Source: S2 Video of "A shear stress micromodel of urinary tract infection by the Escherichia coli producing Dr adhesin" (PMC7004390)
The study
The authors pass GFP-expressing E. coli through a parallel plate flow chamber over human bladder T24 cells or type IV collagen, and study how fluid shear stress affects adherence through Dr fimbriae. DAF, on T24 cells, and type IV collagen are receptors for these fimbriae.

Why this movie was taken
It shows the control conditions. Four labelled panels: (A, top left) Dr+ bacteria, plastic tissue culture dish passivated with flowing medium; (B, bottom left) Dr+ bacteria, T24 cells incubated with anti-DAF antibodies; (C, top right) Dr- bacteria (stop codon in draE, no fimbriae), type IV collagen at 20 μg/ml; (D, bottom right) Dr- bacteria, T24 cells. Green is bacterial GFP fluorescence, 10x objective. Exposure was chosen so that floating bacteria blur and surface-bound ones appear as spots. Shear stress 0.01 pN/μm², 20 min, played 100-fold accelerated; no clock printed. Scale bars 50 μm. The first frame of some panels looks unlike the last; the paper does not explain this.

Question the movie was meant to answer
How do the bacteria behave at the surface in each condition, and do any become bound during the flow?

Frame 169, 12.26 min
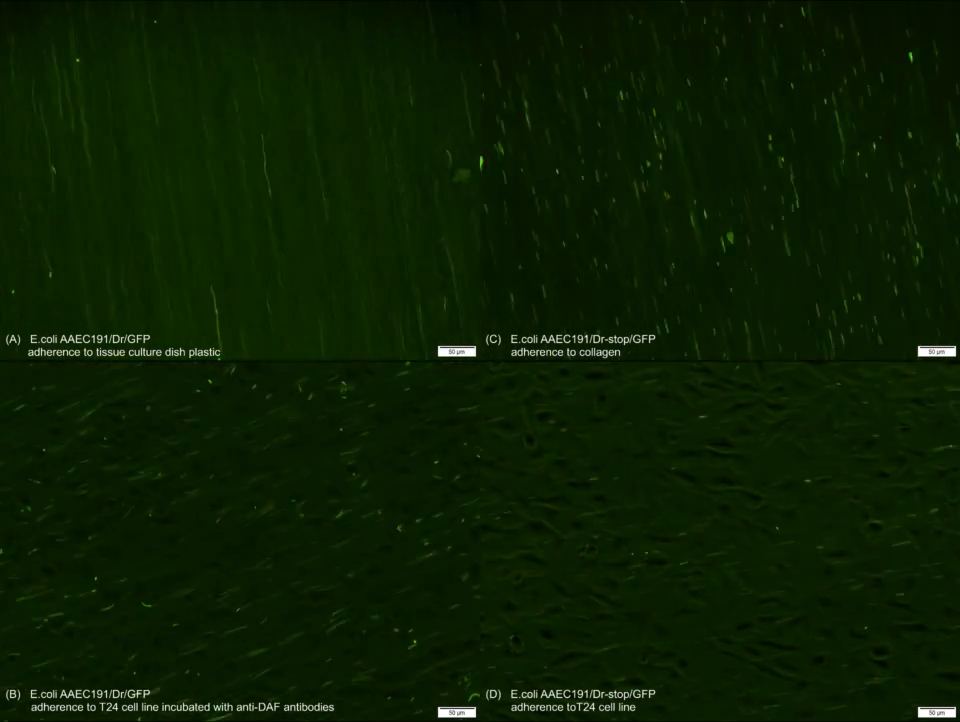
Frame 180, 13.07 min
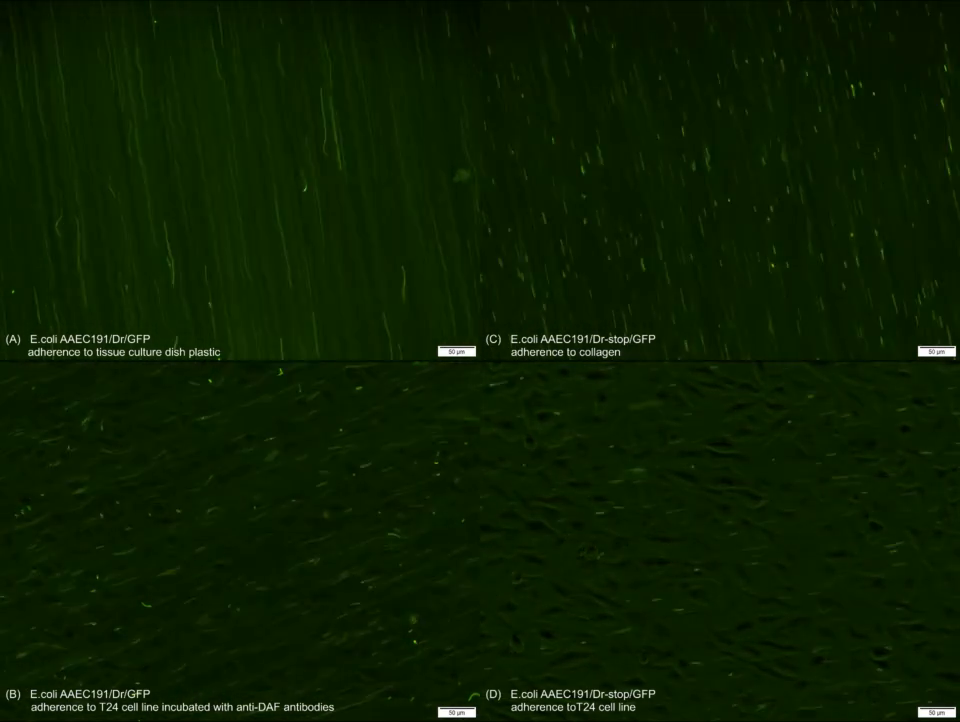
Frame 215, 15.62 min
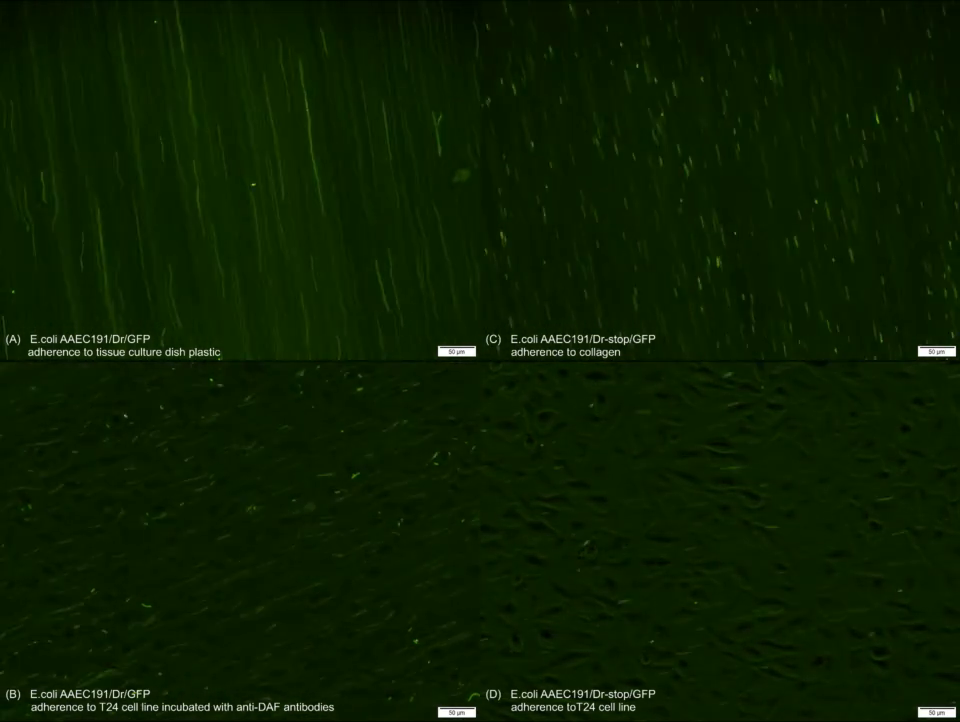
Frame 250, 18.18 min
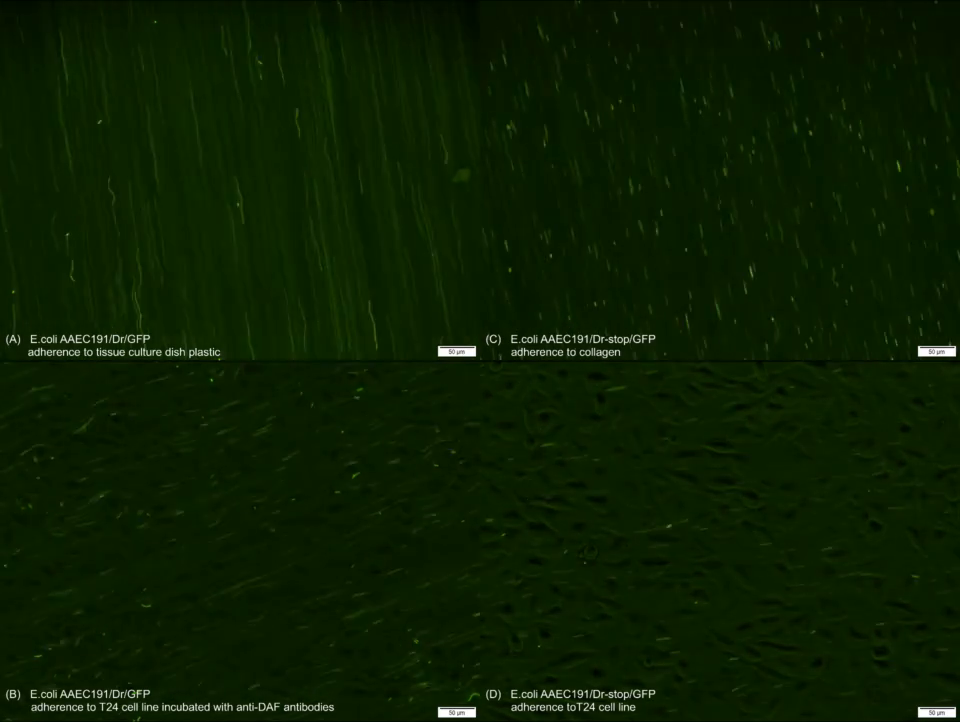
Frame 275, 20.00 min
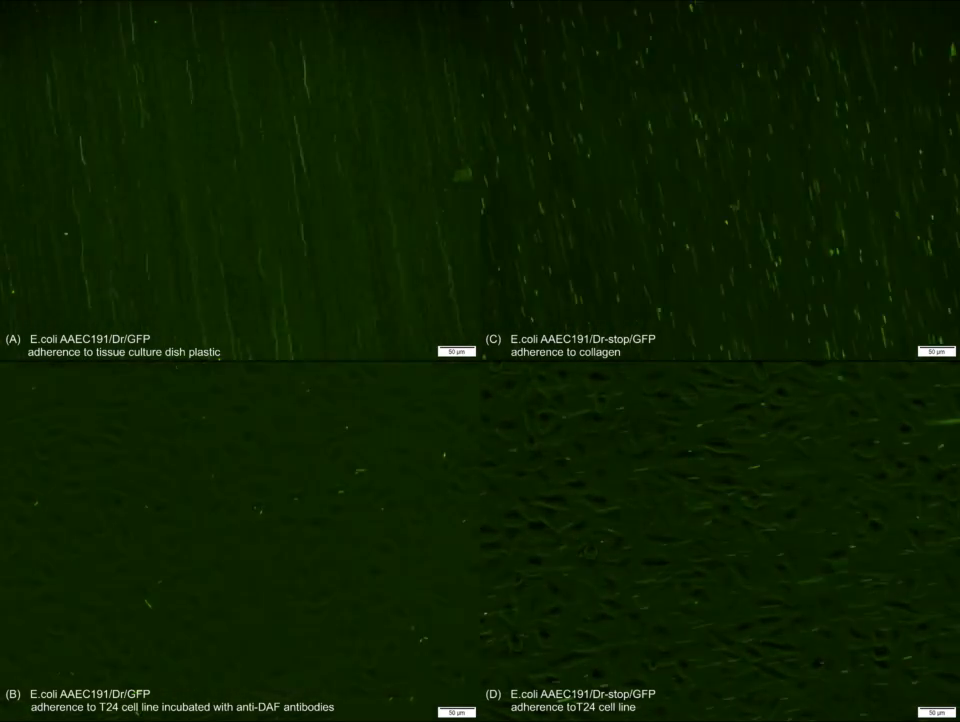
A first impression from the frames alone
Passing traces vanish, haze rises and about half of the held bacteria disappear near the end. Seen: dense traces at 19.42 min are gone by 19.71, the haze becomes brighter and more even, and held bodies fall from about thirty to about sixteen; a few survivors shift about 5 µm downstream. Inference: a rise in flow may have loaded the bonds, making this an unplanned detachment test showing a weak and a strong class of contact. A focus change or the end of recording settings could also lower the count, but would not easily move survivors downstream.

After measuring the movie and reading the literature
Held bacteria nudged downstream at recording's end
In the last half-minute of the receptor-blocked control, passing bacteria abruptly blurred into haze and, of 25 bacteria already held on the bladder cells, 10 stayed put, 9 shifted a few micrometres (8 of them downstream) and 6 could not be found again, which looks like a rise in flow rather than half of them letting go.

With DAF covered by antibody, Dr+ bacteria mostly stream past the T24 cells, and a couple of dozen stay put. At frame 270, about 19.6 min, this one panel changes abruptly: passing traces vanish within one or two frames and an even haze climbs. The other three panels do not change.

The first reader's halving does not hold. Of 25 bodies held beforehand, 10 stay within 3 um, 9 shift 3-8 um and 6 are not found again. In nine quiet windows, 5 of 229 shift and 20 are lost. The shifts stand far outside the quiet range. The losses exceed it only modestly, 24% against up to 17%, and in a smaller field did not exceed it at all. The split between moved and lost also depends on search radius. Later fading overlaps with falling contrast, haze and compression blocks, so I leave it out.

Direction is the best evidence. Passing bacteria travel up and right in all three windows tested, and 8 of the 9 displaced bodies went that way. The layer was sharp and in register as this happened. Some slow defocus afterwards is possible: contrast falls and 7 of 10 unmoved bodies look slightly wider.

A rise in flow fits best, but is inferred; there is no pump log. Traces weaken at known higher shear in S1, and Dr- bacteria at 0.42 and 1.15 in S9 give the same traceless haze. S3 shows downstream shifts and some losses at its steps. S4 shows the effect more weakly, overlapping its quiet windows for shifts, and once the whole layer moved. No haze rise accompanies S3's steps, although that medium held no bacteria. None of the three accumulation movies ends this way. Methods describe a medium wash after 20 min, which may be what began here.

The biological interpretation is partly supported: held bodies were probably pulled, and they differed in outcome. Two classes of contact are not shown, and arrival time did not clearly predict fate. The source paper already models transient and reinforced attachment and tests detachment on unblocked cells and collagen. None of the figures opened shows a flow test of anti-DAF-treated cells; Fig 1 shows them only in a static assay. What is left is one unrepeated event in one panel, and a caution that its last six frames were probably not at the labelled shear.

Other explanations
(1) Focus or stage shift, about 7%: cells stay sharp and in register in frames 269-271, while 8 bodies have already shifted in 270-272; slow defocus may explain late fading and slightly wider spots. (2) Flow stopped, about 2%: stopped bacteria show as spots or clouds in frame 1 of panels A and B, absent here. (3) Clear medium at unchanged speed, about 5%: should lower haze, act over minutes at roughly 35 um/s near the wall (inferred), and not move held bodies. (4) Codec or display change, about 5%: blockiness is visible and may erase faint bodies, but three of the brightest (peaks 57, 38, 34) are gone by frame 271 while dimmer ones persist. (5) Ordinary turnover: still possible for part of the loss (24% against up to 17% in a quiet window), not for the shifts (9/25 against 5/229).

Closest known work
Nearest, opened: PMC7004390 (the source). Same strain, chamber and host cells; flow steps on unblocked T24 cells remove few bacteria, newly bound ones move downstream at higher shear, and Fig 8 already models weak transient versus reinforced attachment. What is left as new is only one unplanned flow-rise-like event on anti-DAF-treated, fixed cells. PMC13608002 (opened at passages): stepwise shear on Dr+ and Dr- E. coli on glass and polystyrene; weakly held Dr- cells leave glass from 0.28 pN/um2 at pH 5.7; abiotic surface, deliberate steps. PMC5491521 (opened at passages): reversible multi-tether adhesion to glass; other strains, no flow step on blocked cells. PMC5309269 (abstract only, not opened): FimH adhesion under flow.

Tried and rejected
'Half disappear': rejected, 6/25 lost. My own first count, 4/21 lost, used an unnecessarily cropped field and is replaced; checks refer partly to it. Weak and strong classes by dwell time: rejected as evidence. First flow-direction and streak-axis attempt was inconclusive, redone in a check. Haze colour did not tell bacteria from medium. Spot threshold 3 is dominated by passing bacteria; panel D at threshold 6 is unreliable.

